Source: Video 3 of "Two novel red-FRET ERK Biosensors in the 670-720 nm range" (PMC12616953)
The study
The authors build two far-red FRET reporters of ERK kinase activity, REKAR67 and REKAR76, which differ in the order of their two fluorescent proteins, and compare them with the cyan/yellow reporter EKAREN4 in living MCF-10A human mammary epithelial cells.

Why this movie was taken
It is part of the basic test of REKAR76. The cells carry both REKAR76 and EKAREN4, both localized to the nucleus; only REKAR76 is shown. Colour is the ratio of the miRFP670nano3 and FRET720 channels (bar 0.4 to 0.8); in the matching figure, white means low FRET and red high FRET. The sensor is designed so that phosphorylation of its ERK substrate raises FRET. EGF (100 ng/mL) is added at 30 min; the MEK inhibitor PD-0325901 and the EGFR inhibitor gefitinib ("PD/Gef", 500 nM each) at 2.5 h. One field, 20x objective, a frame every 6 min, clock 0.1 to 8.1 h. The scale bar has no printed value; bars in the figure made from this movie are 100 µm.

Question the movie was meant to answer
Does the REKAR76 signal change after each treatment, and if so in which direction, how fast, for how long, and how uniformly across cells?

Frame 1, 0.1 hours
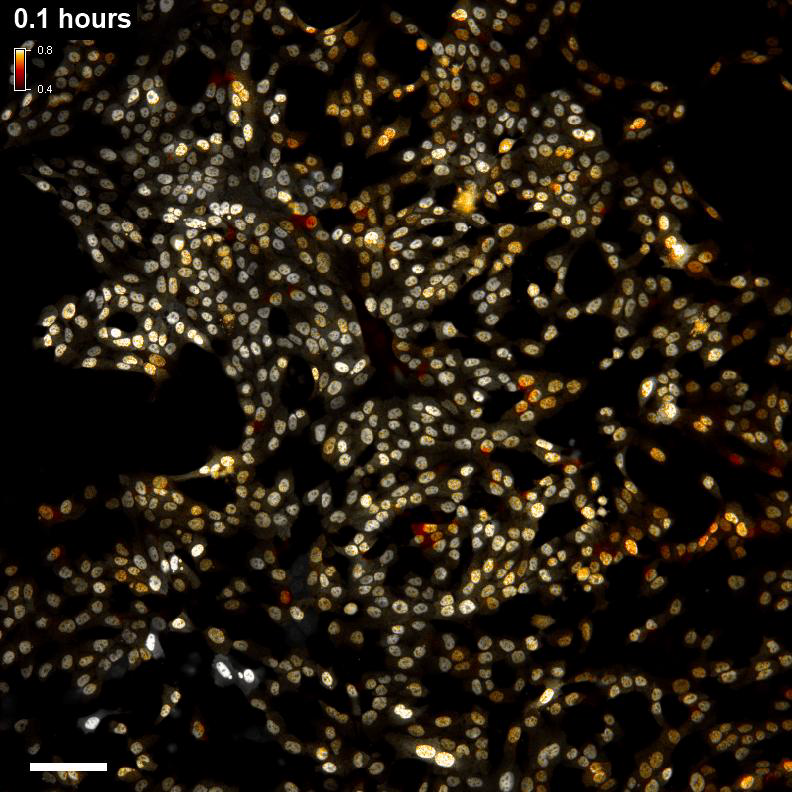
These are MCF-10A mammary epithelial cells, growing as joined islands with cell-free gaps, and REKAR76 is concentrated in their nuclei. When EGF binds EGFR, the receptor drives Ras, Raf, MEK and then ERK, part of which enters the nucleus. There ERK should phosphorylate the sensor's substrate. In EKAR-type sensors the phosphorylated substrate is bound by a domain in the same molecule, bringing the fluorescent proteins into a higher-FRET arrangement, and phosphatases reverse this. The signal therefore reports the balance of kinase and phosphatase activity, not ERK abundance. EGF will test whether the sensor switches on; blocking MEK and EGFR together will test whether its signal depends on the pathway and can be reversed.

At 0.1 h, before EGF, most cells are at the low-FRET end, as expected if little ERK is active. The baseline is not uniform: low-FRET nuclei predominate in the crowded islands, whereas intermediate-FRET nuclei are commoner in sparser regions and toward some margins, with a few small high-FRET groups. These cells may have residual or spontaneous ERK activity; in other work MCF-10A cells show sporadic ERK pulses. However, expression differences or background in dim cells could also shift the ratio, so one frame cannot establish that they are signalling.

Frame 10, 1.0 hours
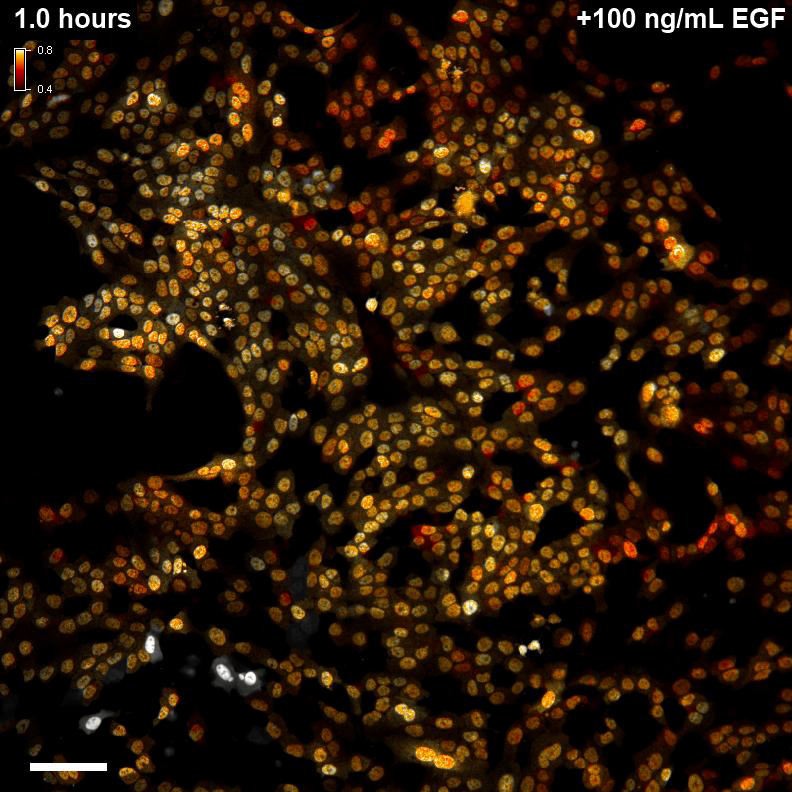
EGF has switched on ERK signalling in nearly every cell, and REKAR76 reports it in the designed direction. The nuclei hold their baseline through 0.6 h, then shift together to higher FRET in the next frame, 0.7 h, which is also the first to carry the EGF label, so the rise takes about 6 minutes or less. For most cells this frame is already the peak. About 99% of nuclei respond. At 100 ng/mL, EGF probably engages enough receptors to override most cell-to-cell differences in timing, so phosphorylation of the nuclear sensor outruns its removal almost everywhere.

From 0.7 to 1.0 h the nuclei give back roughly 30% of the rise, to a similar extent in crowded and sparse regions, while staying well above baseline. This suggests early adaptation: in other work, EGFR internalization, ERK feedback onto Sos and Raf, and phosphatases trim the first peak.

Sparse and marginal cells, already higher before EGF, remain the highest, so the response adds to the starting differences. A few very bright cells stay at the lowest FRET. They are not deaf to EGF, because EKAREN4 in the same cells responds normally (companion movie); their REKAR76 probably lacks working FRET.

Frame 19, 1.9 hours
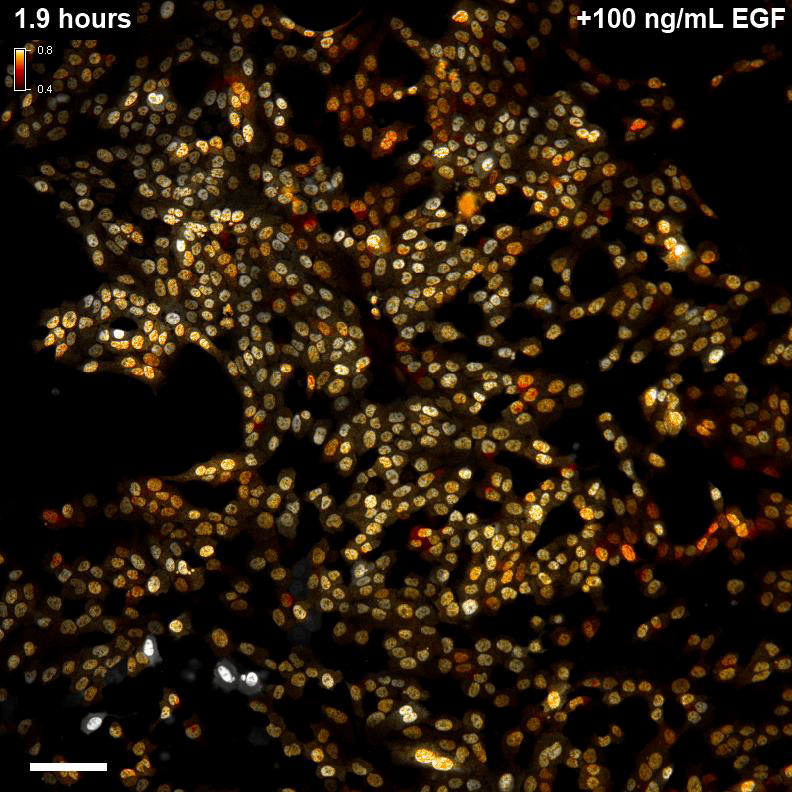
The cells are adapting: with EGF still present, REKAR76 falls from its first peak. About a third of the EGF-induced rise is left by 1.5 h and a little under a third by 1.9 h, so the decline is fast at first and then slows. The fall is graded and shared by neighbours, so dephosphorylation is outpacing ERK on the sensor across the sheet. Receptor internalization and feedback on Sos and Raf probably contribute, as could EGF depletion; the ratio cannot separate these. EKAREN4 in the same field still holds about half of its rise at 1.9 h (companion movie), so REKAR76 probably makes the loss of ERK activity look deeper than it is.

Crowded islands end nearest the low-FRET end, but the fraction lost is only slightly greater than in sparse regions, so most of the earlier difference is simply carried along. Many nuclei retain some raised FRET, which means partial adaptation rather than shut-off.

One bright, rounded cell near the centre splits in two at 1.4 h, and both bodies are small and compact at 1.9 h. It probably divided, and so was likely committed before EGF arrived. It reads lowest FRET as it rounds and splits, although its neighbours are raised, so in a mitotic cell the ratio may not reflect ERK alone.

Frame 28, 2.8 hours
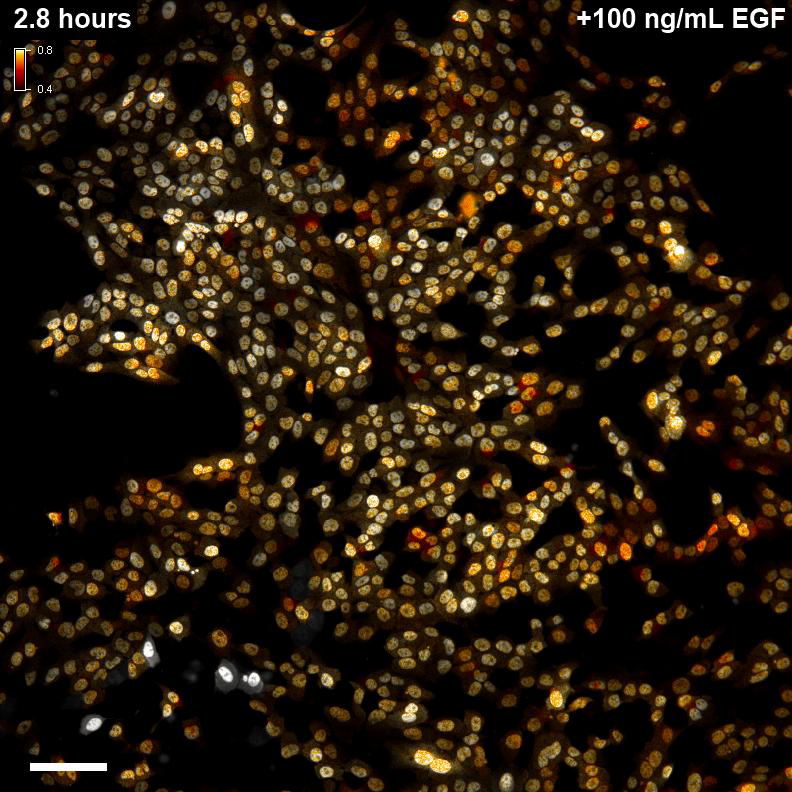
The cells are holding a partly adapted ERK state, with only a slow further decline. Between 1.9 and 2.8 h most nuclei keep roughly a quarter of their EGF-induced rise, while marginal cells and the small high-FRET clusters keep their lead. This suggests that receptor output and phosphatase activity are nearly balanced.

The calm average hides a few independent cells. One nucleus near a gap below the centre, already back at low FRET by about 1.8 h, rises again at 2.4–2.5 h and stays high to 2.8 h while its neighbours do not move. EKAREN4 in the same cell rises with it (companion movie), so this is a real second burst of ERK activity. Such re-firing is rare here, but it shows that adapted cells can still switch the pathway back on.

No sheet-wide drop appears after 2.5 h, the stated time of PD/Gef addition, and the movie's own label still gives only EGF. Probably the inhibitors are not yet present; the 2.5 h may count from EGF rather than from the start.

The compact pair near the centre no longer stands out by about 2.3 h, and two more ordinary nuclei lie there. This fits daughters rebuilding interphase nuclei and strengthens the division reading.

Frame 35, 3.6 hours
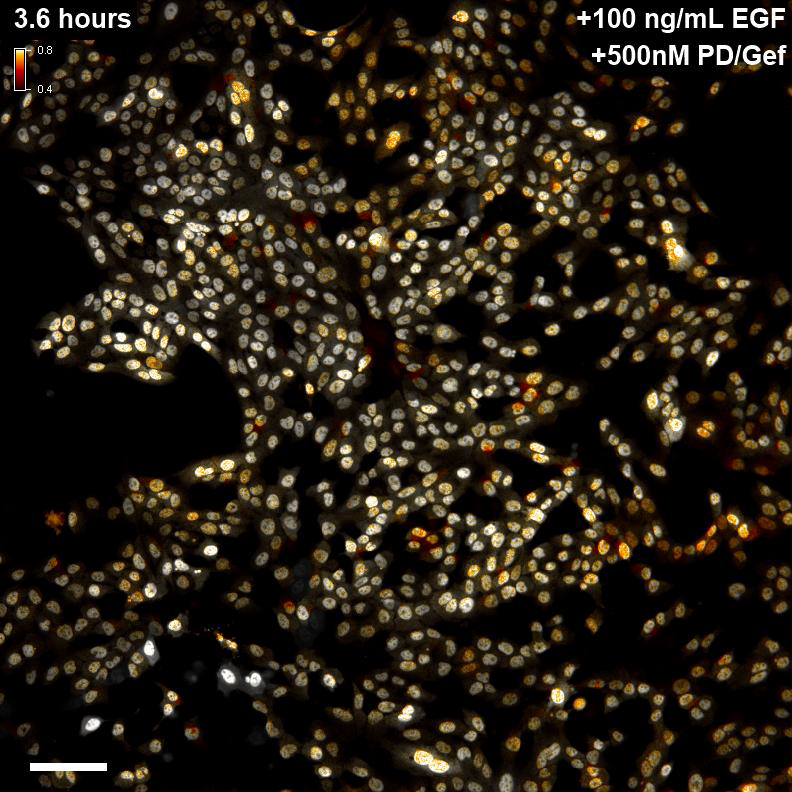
Blocking MEK and EGFR has removed the ERK activity left after adaptation, and phosphatases are stripping the sensor. Nuclei hold their raised FRET through 2.9 h. At 3.1 h, when the PD/Gef label first appears, they drop together, all the way to the pre-EGF level, so clearance takes no more than about 12 minutes. EKAREN4 in the same cells needs until about 3.3 h (companion movie). The drop supports the earlier view that the drugs were absent at 2.8 h and shows that the late signal was pathway-dependent. A version of REKAR76 that cannot be phosphorylated shows no comparable rise or fall in its own movie, so the change comes from the ERK site.

Marginal cells and small clusters also fall, but to their own higher starting level. Because cells regain almost the same ranking they had before EGF, most of that baseline difference is probably independent of ERK.

In the sparse area below the main islands, one nucleus shifts to higher FRET at 2.8–2.9 h, turns granular at 3.1 h and breaks into fragments by 3.3–3.6 h, most likely by apoptosis. It began before the label, so the drugs probably did not trigger it. A large, high-FRET rounded body above the centre, there since the start, is lost between 3.2 and 3.3 h and leaves a faint patch; it probably detached or lysed.

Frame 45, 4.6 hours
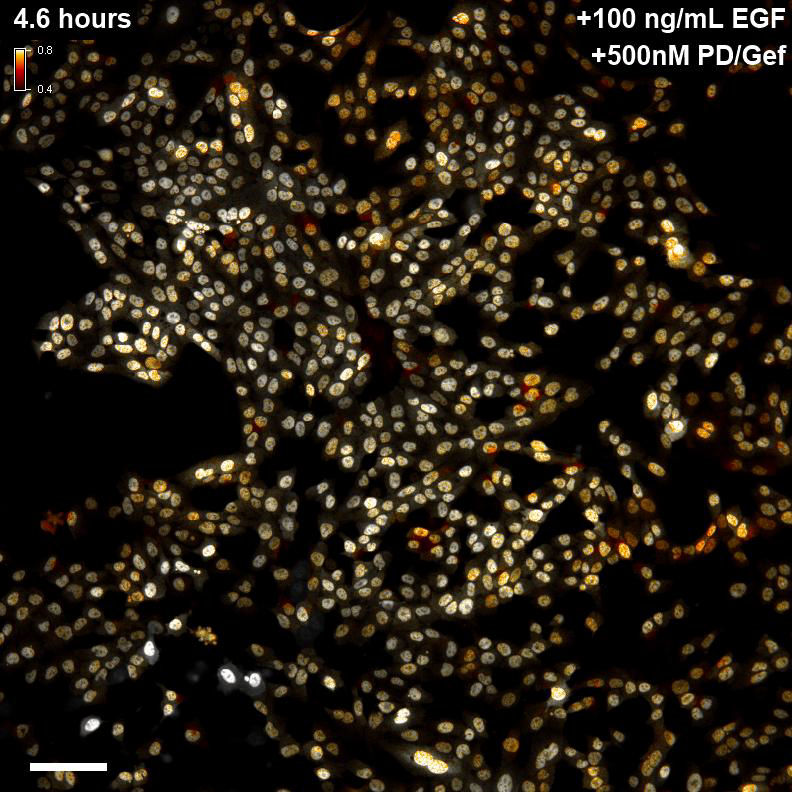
The cells stay in the inhibited state, with little change from 3.6 to 4.6 h. Nuclei in the crowded islands remain at or near the low-FRET end, with no sheet-wide rebound and no clear ERK pulses. A creep toward higher FRET of only a few percent of the EGF response is not a returning signal: the non-phosphorylatable sensor drifts equally, and EKAREN4 in these cells does not follow (companion movies). With MEK blocked, ERK probably stays largely unphosphorylated, so phosphatases meet little opposition at the sensor. In other work, MEK inhibition relieves ERK feedback on Raf and the receptor, which can let signalling recover. No such recovery shows here, perhaps because gefitinib also holds EGFR off.

The same marginal cells and small clusters keep their higher FRET for the whole hour. Under the drugs EKAREN4 is close to its floor in these same cells, and the non-phosphorylatable REKAR76 shows a similar spread between cells. Most of the offset is therefore a property of this sensor and its readout, not ERK activity; background or unequal fluorophore signal in dim cells is the likely cause.

At the outer edge of one crowded island, a cell that rounded by 3.8 h splits in two at 4.3–4.4 h. It probably divided: cells already past their commitment point can evidently finish mitosis without this pathway.

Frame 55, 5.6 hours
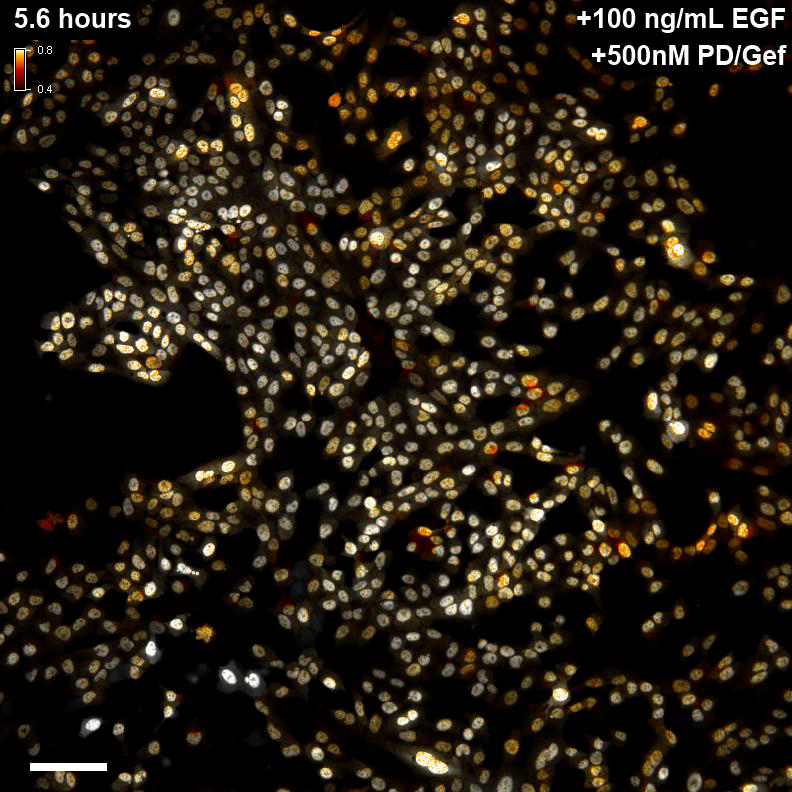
The cells remain locked in the inhibited state. About two and a half hours after the PD/Gef label appeared, nuclei in the crowded islands are still at or near the low-FRET end, with no sheet-wide rise between 4.6 and 5.6 h despite EGF remaining in the label. MEK output therefore probably stays too low for ERK to outpace phosphatases on the sensor, and any loss of feedback has not visibly restored signalling.

The sheet itself is still alive and moving: nuclei shift relative to their neighbours while most keep similar ratios. The raised-FRET margins and small clusters persist, which again favours an ERK-independent offset over pulsing kinase activity.

Some cells go through mitosis with the pathway blocked. In a sparse area below the main island, the sensor of one cell is spread through the cell body at 4.8 h, as expected once the nuclear envelope opens; the cell rounds by 5.1 h and splits into two by 5.4–5.5 h. Another, at the edge of a crowded island, rounds at 4.7 h, splits at 4.9 h, and its daughters flatten by 5.6 h. A third, in the sparse area, rounds from 5.0–5.2 h and has not yet split. The divisions last about half an hour to an hour from rounding to splitting, so they look unhindered by the drugs.

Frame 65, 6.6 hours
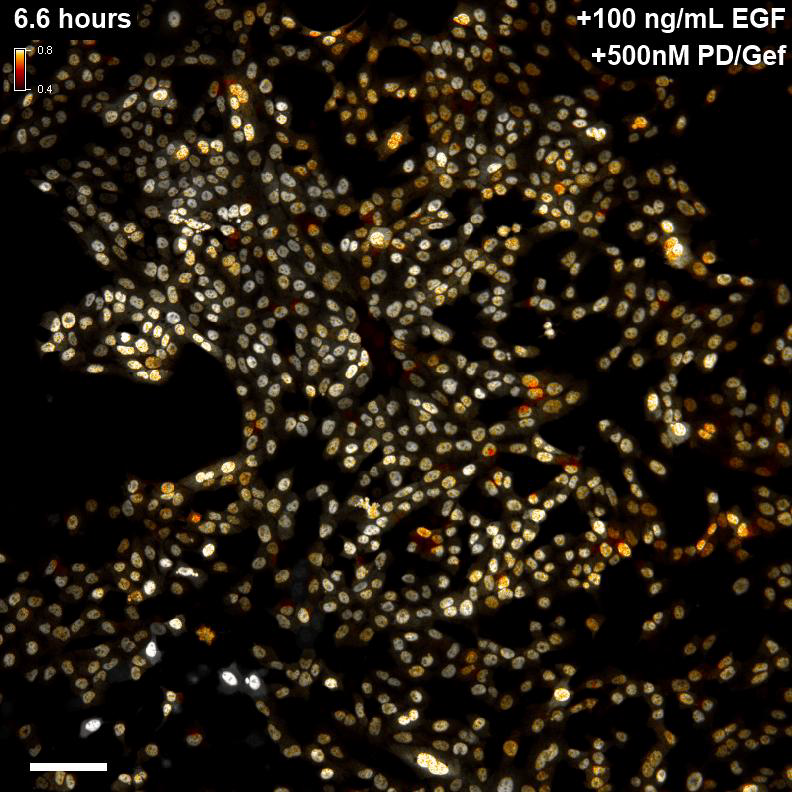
The cells remain in the inhibited state. Crowded islands stay at or near the low-FRET end from 5.6 to 6.6 h, about three and a half hours after the PD/Gef label appeared, so neither EGF nor any relief of feedback has visibly reopened the pathway. Most high-FRET margins and clusters persist.

Individual cells keep dividing. In a gap right of centre, one cell rounds by 5.9 h, compacts by 6.1 h and becomes two small bodies by 6.3 h. It probably divided, having likely passed the ERK-dependent commitment to cycle earlier, but the bodies are small enough that apoptosis is possible. Just above that gap, a nucleus that was sharp at 5.8 h loses its outline at 6.0 h as the sensor spreads through the cell, which then rounds and splits in two at 6.6 h. The rounded cell left in the sparse area below the main island splits by 5.8 h.

Below centre, a cell that had been bright and round splits into two irregular bodies at 5.9 h, and both turn granular by about 6.4 h. Either it divided and both daughters died, or this was apoptotic fragmentation from the start. The fragments shift toward higher FRET, but a disintegrating cell no longer reports ERK reliably. In other work EGFR–ERK signalling restrains pro-apoptotic Bim in MCF-10A cells; one death cannot show that here.

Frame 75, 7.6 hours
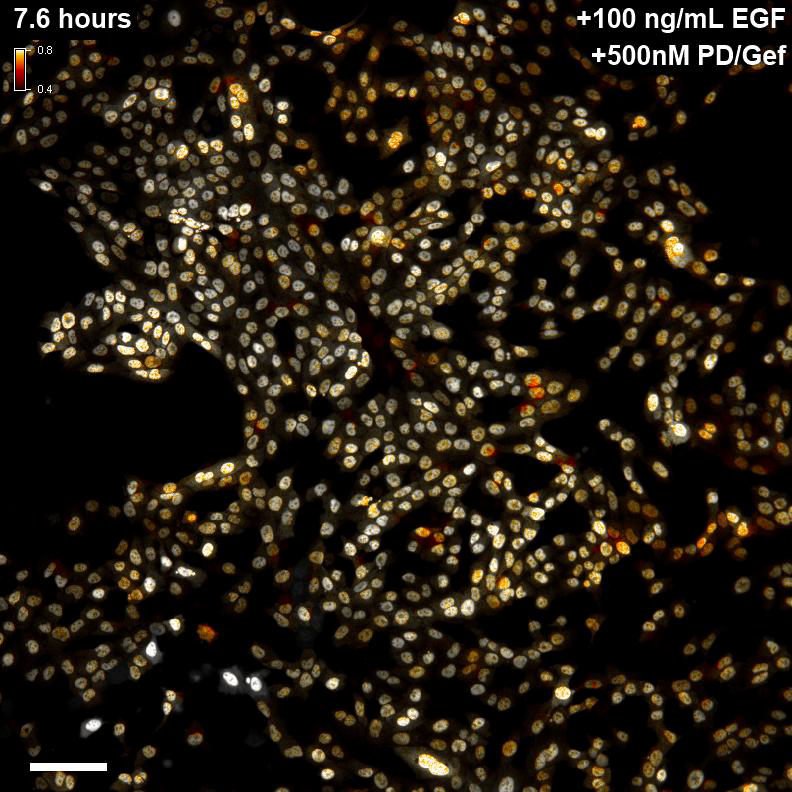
The cells stay in the inhibited state. From 6.6 to 7.6 h, about four and a half hours after the PD/Gef label appeared, nuclei in the crowded islands remain near the low-FRET end and the raised margins and clusters keep their offset. The block on MEK and EGFR is therefore still holding, with no visible rebound or pulses.

The two small bodies in the gap right of centre spread and dim from about 6.9 h, and by 7.6 h they are paired, flatter nuclei with ratios like their neighbours. Daughters re-forming interphase nuclei would do this and dying fragments would not, so division is now much the better reading. The pair that split at 6.6 h just above the gap likewise dims and flattens into two soft-edged nuclei by 7.4–7.6 h, which supports division there too. Cells already committed can evidently finish mitosis with the pathway blocked; new entry into the cycle cannot be judged here.

Below centre, the dead cell's granules do not disperse. They draw together into two compact clumps, each pressed against a neighbouring nucleus, perhaps because those neighbours have engulfed them.

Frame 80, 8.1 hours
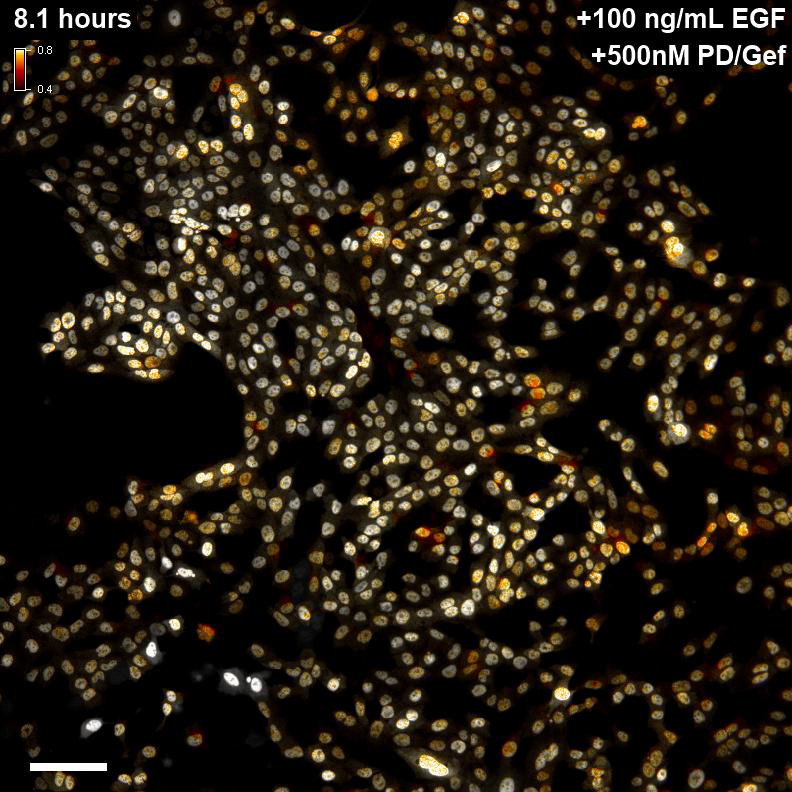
The cells end the movie still in the inhibited state. From 7.6 to 8.1 h, about five hours after the PD/Gef label appeared, nuclei in the crowded islands stay near the low-FRET end. The raised margins and clusters keep their offset, and no shift lasts or spreads across the sheet. Phosphatases therefore still dominate at the sensor, with EGF nominally present and no sign of the pathway escaping. Nuclei keep their shape and their places among neighbours, so the low ratio reflects lost signalling in a largely intact sheet, not general cell death.

Taken together, REKAR76 rose within one 6-minute frame of the EGF label in about 99% of cells, lost roughly three quarters of that rise by 2.8 h, then returned to its starting level in the first frame carrying the drug label and stayed there. The direction of change was widely shared, but absolute ratios were not, so each cell is best judged against its own baseline. Because the drugs were combined, the movie cannot separate MEK from EGFR dependence.

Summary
In MCF-10A cells, EGF-bound EGFR signals through Ras, Raf and MEK to ERK. Nuclear REKAR76 reports the balance between ERK phosphorylating its substrate and phosphatases reversing this. Before EGF (0.1–0.6 h), most nuclei in crowded islands sat near low FRET, while many marginal cells and small clusters were higher. At 0.7 h, in the first frame labelled EGF, about 99% of nuclei had shifted to higher FRET. Signalling then adapted: roughly 30% of the rise was gone by 1.0 h, about two thirds by 1.5 h and three quarters by 2.8 h, probably through receptor internalization, feedback on Sos and Raf, and phosphatases, though EGF depletion is possible. A few cells fired again on their own. At 3.1 h, when the PD/Gef label appeared, nuclei dropped together to their pre-EGF level. Phosphatases evidently clear the sensor quickly once MEK and EGFR are blocked. Nuclei stayed at baseline to 8.1 h without rebound or clear pulses, while the sheet remained largely intact and several cells divided.

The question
The movie answers this clearly for direction, speed and duration, and partly for uniformity. FRET rises within one frame, about 6 minutes (0.6 versus 0.7 h), falls to about a third of the rise by 1.5–1.9 h, and keeps about a quarter through 2.9 h. It returns to baseline within about 12 minutes of the drug label (2.9 versus 3.1 h) and stays down for five hours. The drop comes later than the stated 2.5 h but fits 2.5 h counted from EGF. In its own companion movie, REKAR76 that cannot be phosphorylated shows no comparable response, so the change depends on the ERK site. EKAREN4 in the same cells rises equally fast but keeps about half of its rise at 1.9 h and needs until about 3.3 h to clear, so REKAR76 falls further and faster as ERK activity declines. Direction is shared by nearly all cells; absolute ratio is not. The drugs cut short the EGF response, and their combination hides which target matters.

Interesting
1. Margins and small clusters keep raised FRET before EGF and under both drugs. EKAREN4 in the same cells shows little of this under the drugs, and the non-phosphorylatable REKAR76 has a similar spread, so an ERK-independent offset is now likely (fairly high confidence), from background or unequal fluorophore signal. A small ERK-dependent part before EGF is possible. Imaging each fluorophore separately, with background subtraction, would locate the cause.

2. A few very bright cells at the sparse lower edge stay at the lowest FRET from 0.1 to 8.1 h, yet EKAREN4 in them responds to EGF. The cells signal; their REKAR76 does not report it. Their dim cytoplasm reads equally low, which argues against detector saturation and for a sensor without working FRET, perhaps truncated or recombined (moderate confidence). Sequencing the integrated sensor in such cells would test this.

3. In a few cells ERK switches on independently: one near a gap below the centre re-fires at 2.4–2.9 h, in both sensors, and stops with the drugs. This shows that REKAR76 can follow single-cell pulses (fairly confident). A longer movie with EGF and no drugs would show how common they are.

4. Under blockade, several cells divide (splitting at 4.3–6.6 h, fairly confident), probably because they were already committed. Deaths also occur, but one nucleus began to break down at 2.8–2.9 h, before the drug label, so death need not follow from lost survival signalling. Count both against vehicle, using cell-cycle and caspase reporters.

